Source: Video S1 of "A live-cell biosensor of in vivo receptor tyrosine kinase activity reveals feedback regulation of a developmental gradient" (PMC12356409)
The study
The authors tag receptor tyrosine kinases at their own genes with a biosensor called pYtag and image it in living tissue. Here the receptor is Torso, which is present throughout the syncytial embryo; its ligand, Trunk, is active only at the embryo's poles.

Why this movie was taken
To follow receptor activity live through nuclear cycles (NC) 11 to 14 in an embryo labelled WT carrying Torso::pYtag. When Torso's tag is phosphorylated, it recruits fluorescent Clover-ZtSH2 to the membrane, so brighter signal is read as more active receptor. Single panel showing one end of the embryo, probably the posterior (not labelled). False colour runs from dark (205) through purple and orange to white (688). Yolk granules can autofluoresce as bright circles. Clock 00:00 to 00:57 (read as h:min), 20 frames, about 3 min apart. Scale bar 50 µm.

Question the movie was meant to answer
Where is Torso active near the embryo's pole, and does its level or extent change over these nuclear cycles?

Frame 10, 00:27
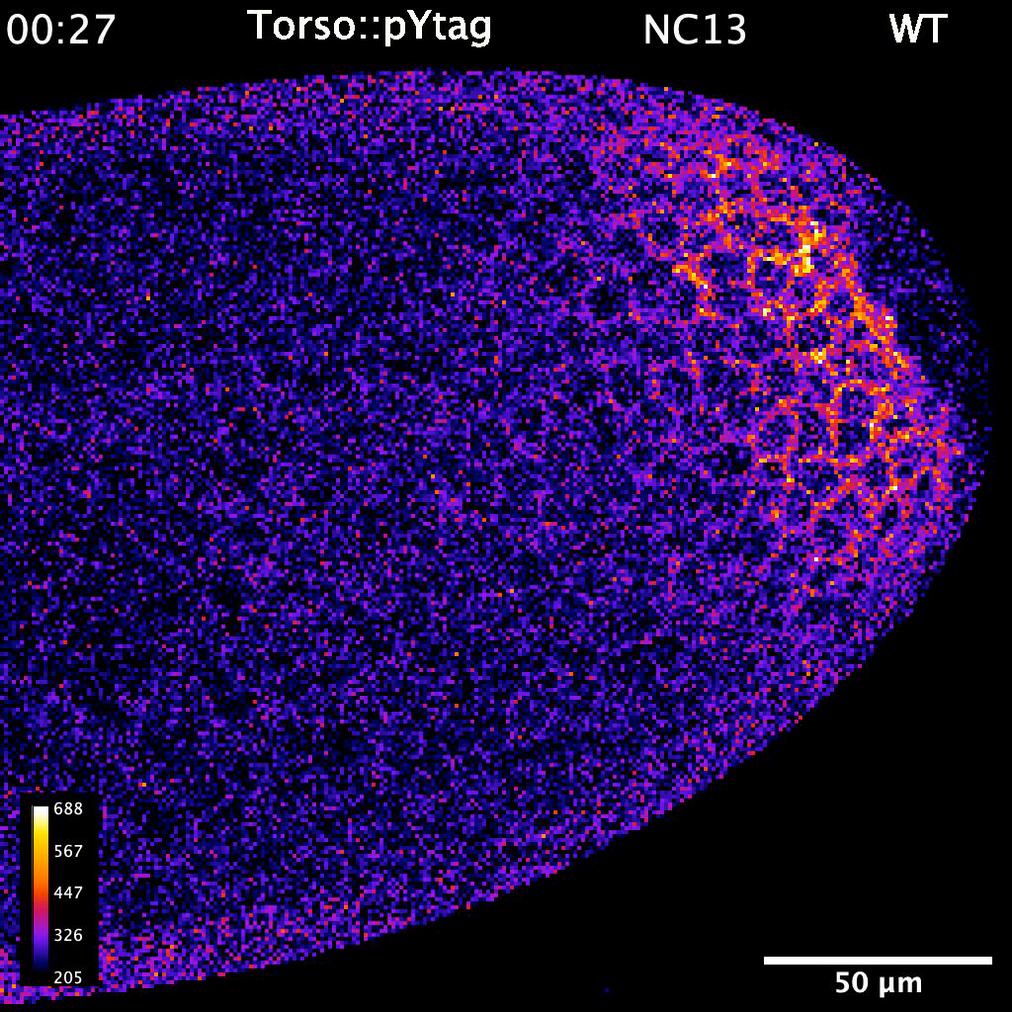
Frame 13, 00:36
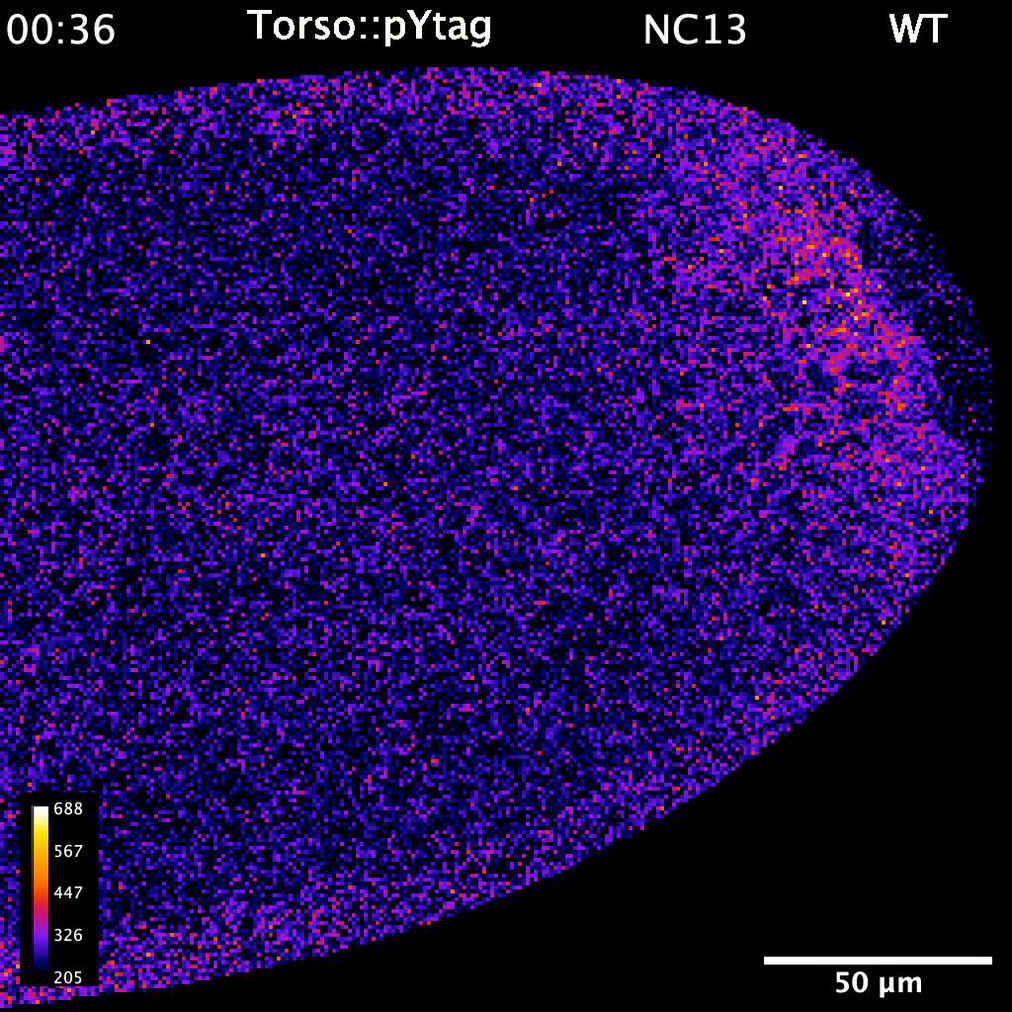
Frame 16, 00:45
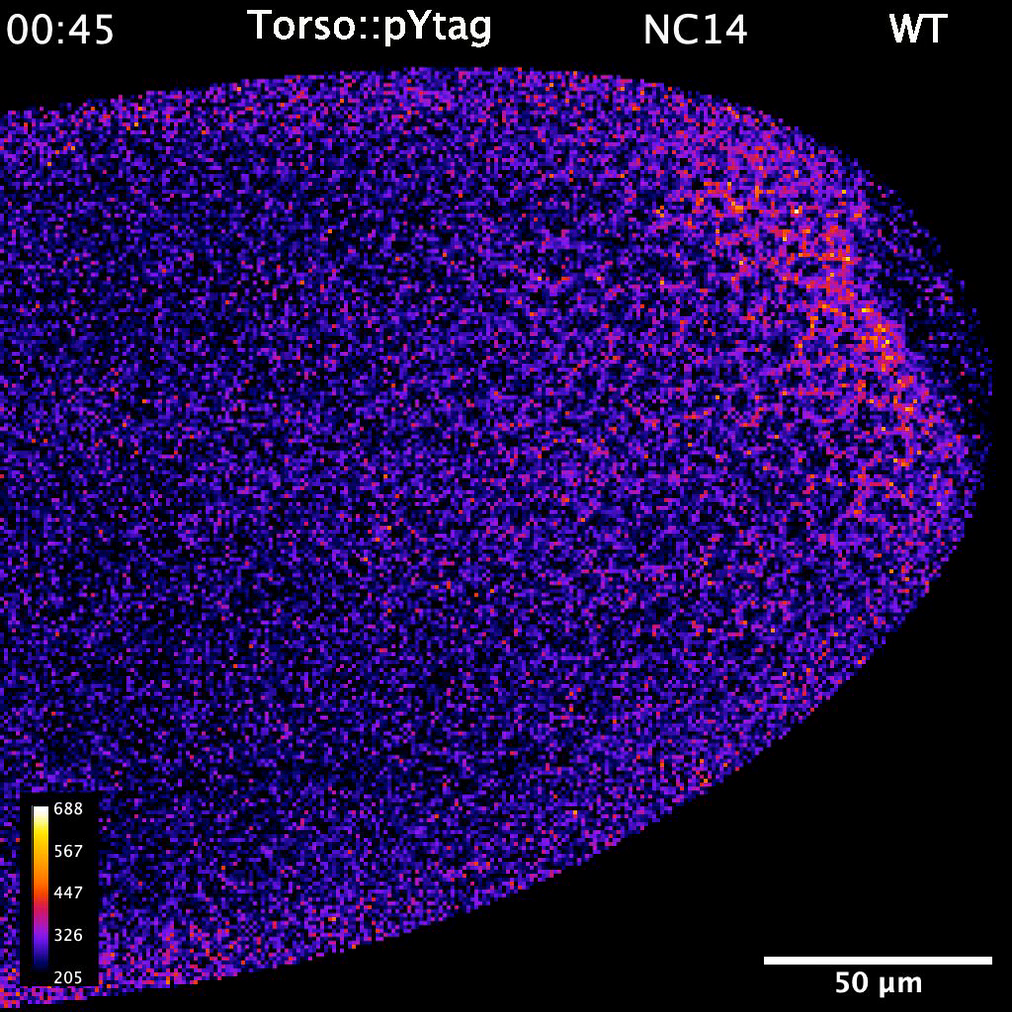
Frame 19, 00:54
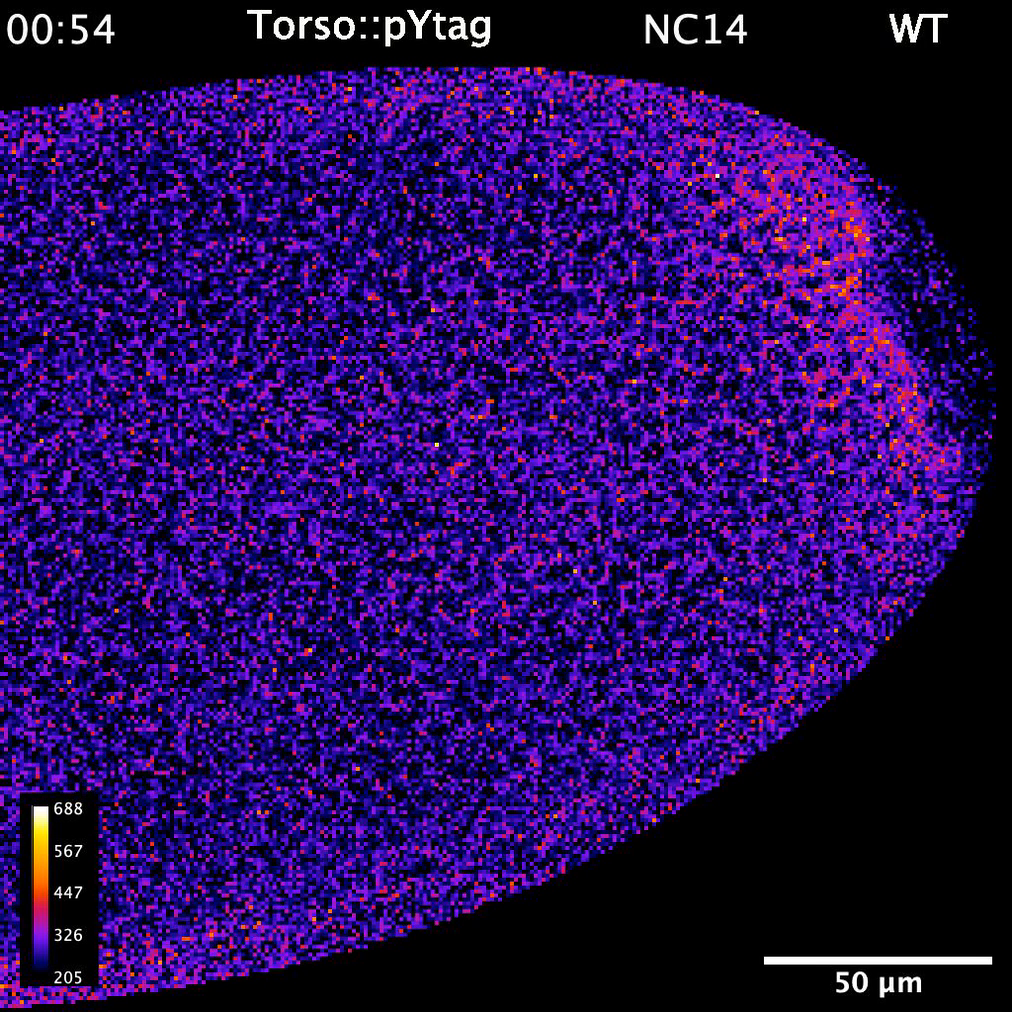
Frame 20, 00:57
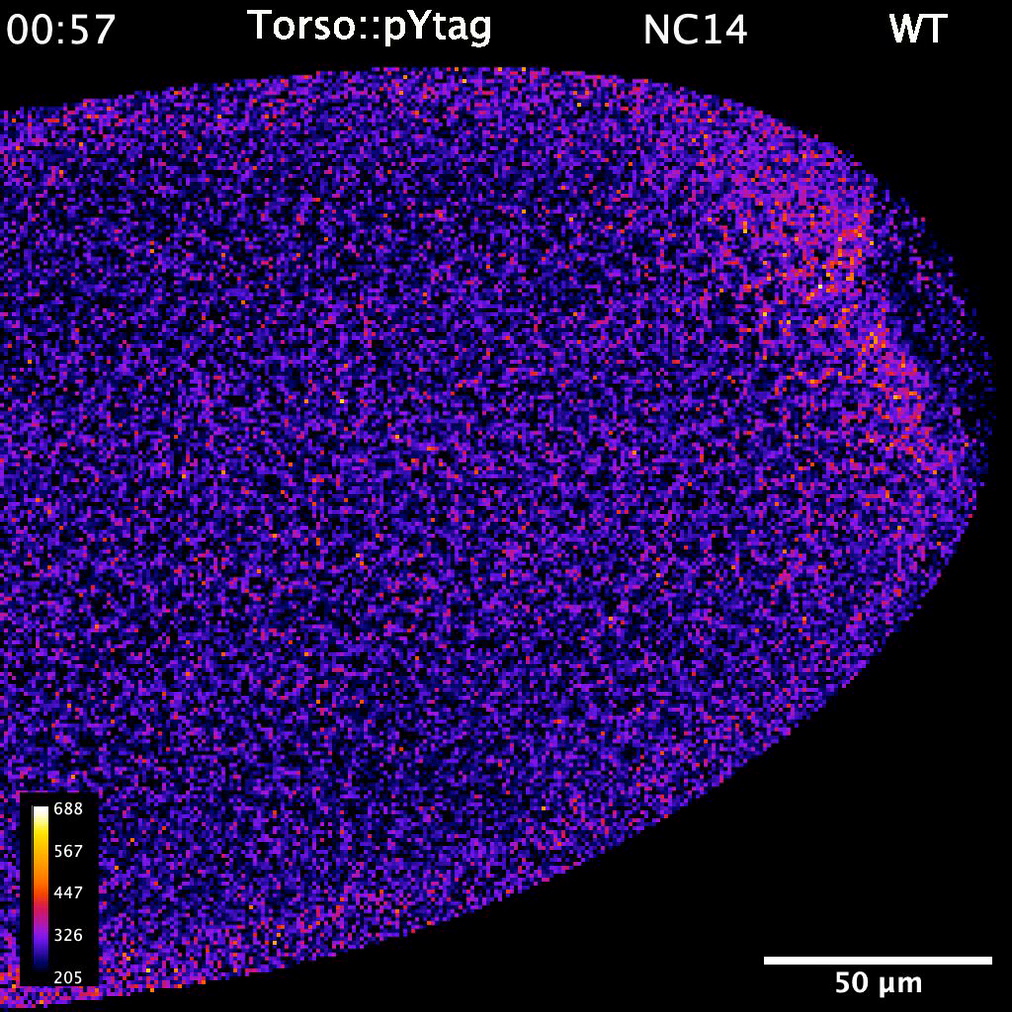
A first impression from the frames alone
Torso activity falls during NC13 and does not fully recover in NC14. Frames: rims are bright at 00:27-00:30, the cap is faintest at 00:39, and the NC14 mesh stays weaker than in NC11-12. My earlier averages compared smooth stages and gave similar signal at 00:12 and 00:24 (midline and brighter flank), then less than half at 00:36, so unfolding alone is a poor explanation. The trunk does not dim in parallel across NC14; it brightens. Inference: the receptor may be switched off or removed while ligand is still present. The ksr RNAi companion embryo keeps a bright cap into NC14, which suggests feedback from ERK signalling onto Torso. Bleaching of bound reporter, focus and loss of total receptor remain open.

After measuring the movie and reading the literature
Torso activity fades at the embryo's pole
In this one living fly embryo, the signal from an active receptor at one end drops by at least half during the last rapid division cycles and only partly returns, which the source paper already reports and attributes to the downstream ERK pathway turning its own receptor down.

The observation is real in the one WT embryo available. I turned the false colours back into grey values with the movie's own bar and compared the polar cap with the trunk. From NC11 to NC14 the cap lost 50-78% of its excess, by 5 of 5 measures, including one that ignores the clipped dark pixels. In the all-frame mask the excess is 104 at the start of NC12, 82 at 00:27, 34 at 00:39, 48 at 00:42 and 30 at the end. The fall thus begins in NC12, is steepest in NC13, and the NC14 recovery is brief. The trunk does not dim; it brightens slightly in NC14.

The tests that would separate receptor activity from membrane area, total receptor or laser dose cannot be run on these files. The one companion movie, ksr RNAi, gives a weaker answer than I first wrote. Its cap is level or brighter in NC14 by 3 of 5 measures, but falls by 29% and 38% in the other two, and it fades within NC14. WT fell more in every measure. The two embryos are not a matched pair, and the imaged end of the ksr embryo is unlabelled. Alone, they only favour feedback.

The paper carries the case. Its summary states that Torso activity decreases through ERK-pathway-dependent negative feedback, and its Results cite this very movie. Figure 3 plots the fall in 10 embryos. Figure 4 compares 11 matched controls with 10 ksr RNAi embryos, and shows that optogenetic activation of the pathway lowers the signal further. Figure S4 argues against bleaching and loss of total Torso; Figure S2E plots the rising trunk background. What is seen is loss of recruited reporter; dephosphorylation under continued ligand is inferred. The mechanism and a closed loop are untested, and the tag may exaggerate the feedback, as the authors say. The preprint makes the same claims.

One candidate for something new does not hold up as a general effect. The cap steps up around the NC13-14 division in both embryos, but this happens at only 2 of 6 divisions, and in ksr RNAi it comes just before the NC14 label. Membrane folding in a projected image would do as well as a mitotic drop in phosphorylation; mitotic erasure of ERK is a related but different reading.

Verdict: confirmed, rightly interpreted on the paper's evidence, and one of the paper's main conclusions. Not new.

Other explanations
1. Bleaching (about 0.02 as main cause): the WT trunk does not dim, though it is clipped and mostly ligand-independent; embryos imaged only in NC14 are just as dim, n = 3-6 (Fig S4A). 2. Loss of total receptor (about 0.03): Torso::sfGFP rises slightly, n = 5 (Fig S4E), but in another line and in a z-slice. 3. Focus, projection or membrane shape (about 0.05 for the between-cycle fall; may contribute to the 00:39 minimum): no membrane marker here; NC14 signal stays high in ksr embryos of the paper (Fig 4C-D). 4. Ligand loss or trapping (about 0.05): should also lower ksr RNAi; the paper finds no amplitude loss (Fig 4D), although my 2 of 5 falling measures leave room for a part, and trapping may narrow the domain. 5. Trunk background rising into the difference: real (228 > 244; Fig S2E) but later and far smaller than the cap loss.

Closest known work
PMC12356409 (source; opened): same observation, same interpretation, same movie, with replicates and perturbations; nothing of the main finding is left as new. PMC11741313 (its preprint; opened): same claims. PMC7615346 (opened): ERK activity is erased before mitosis in zebrafish and Drosophila embryos; related only to a possible within-cycle dip, and it reads ERK rather than receptor. PMC4359736 (search abstract only): furrow membrane ingresses and regresses each cycle.

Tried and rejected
First cap mask included scale bar and header text; rebuilt. My earlier statement that the ksr cap simply does not fall was too strong: it depended on the mask. My earlier statement of a dip and rebound around each division is withdrawn: 2 of 6 divisions. Repeated frames and saturation rejected. Three searches found no earlier report than the source and its preprint.

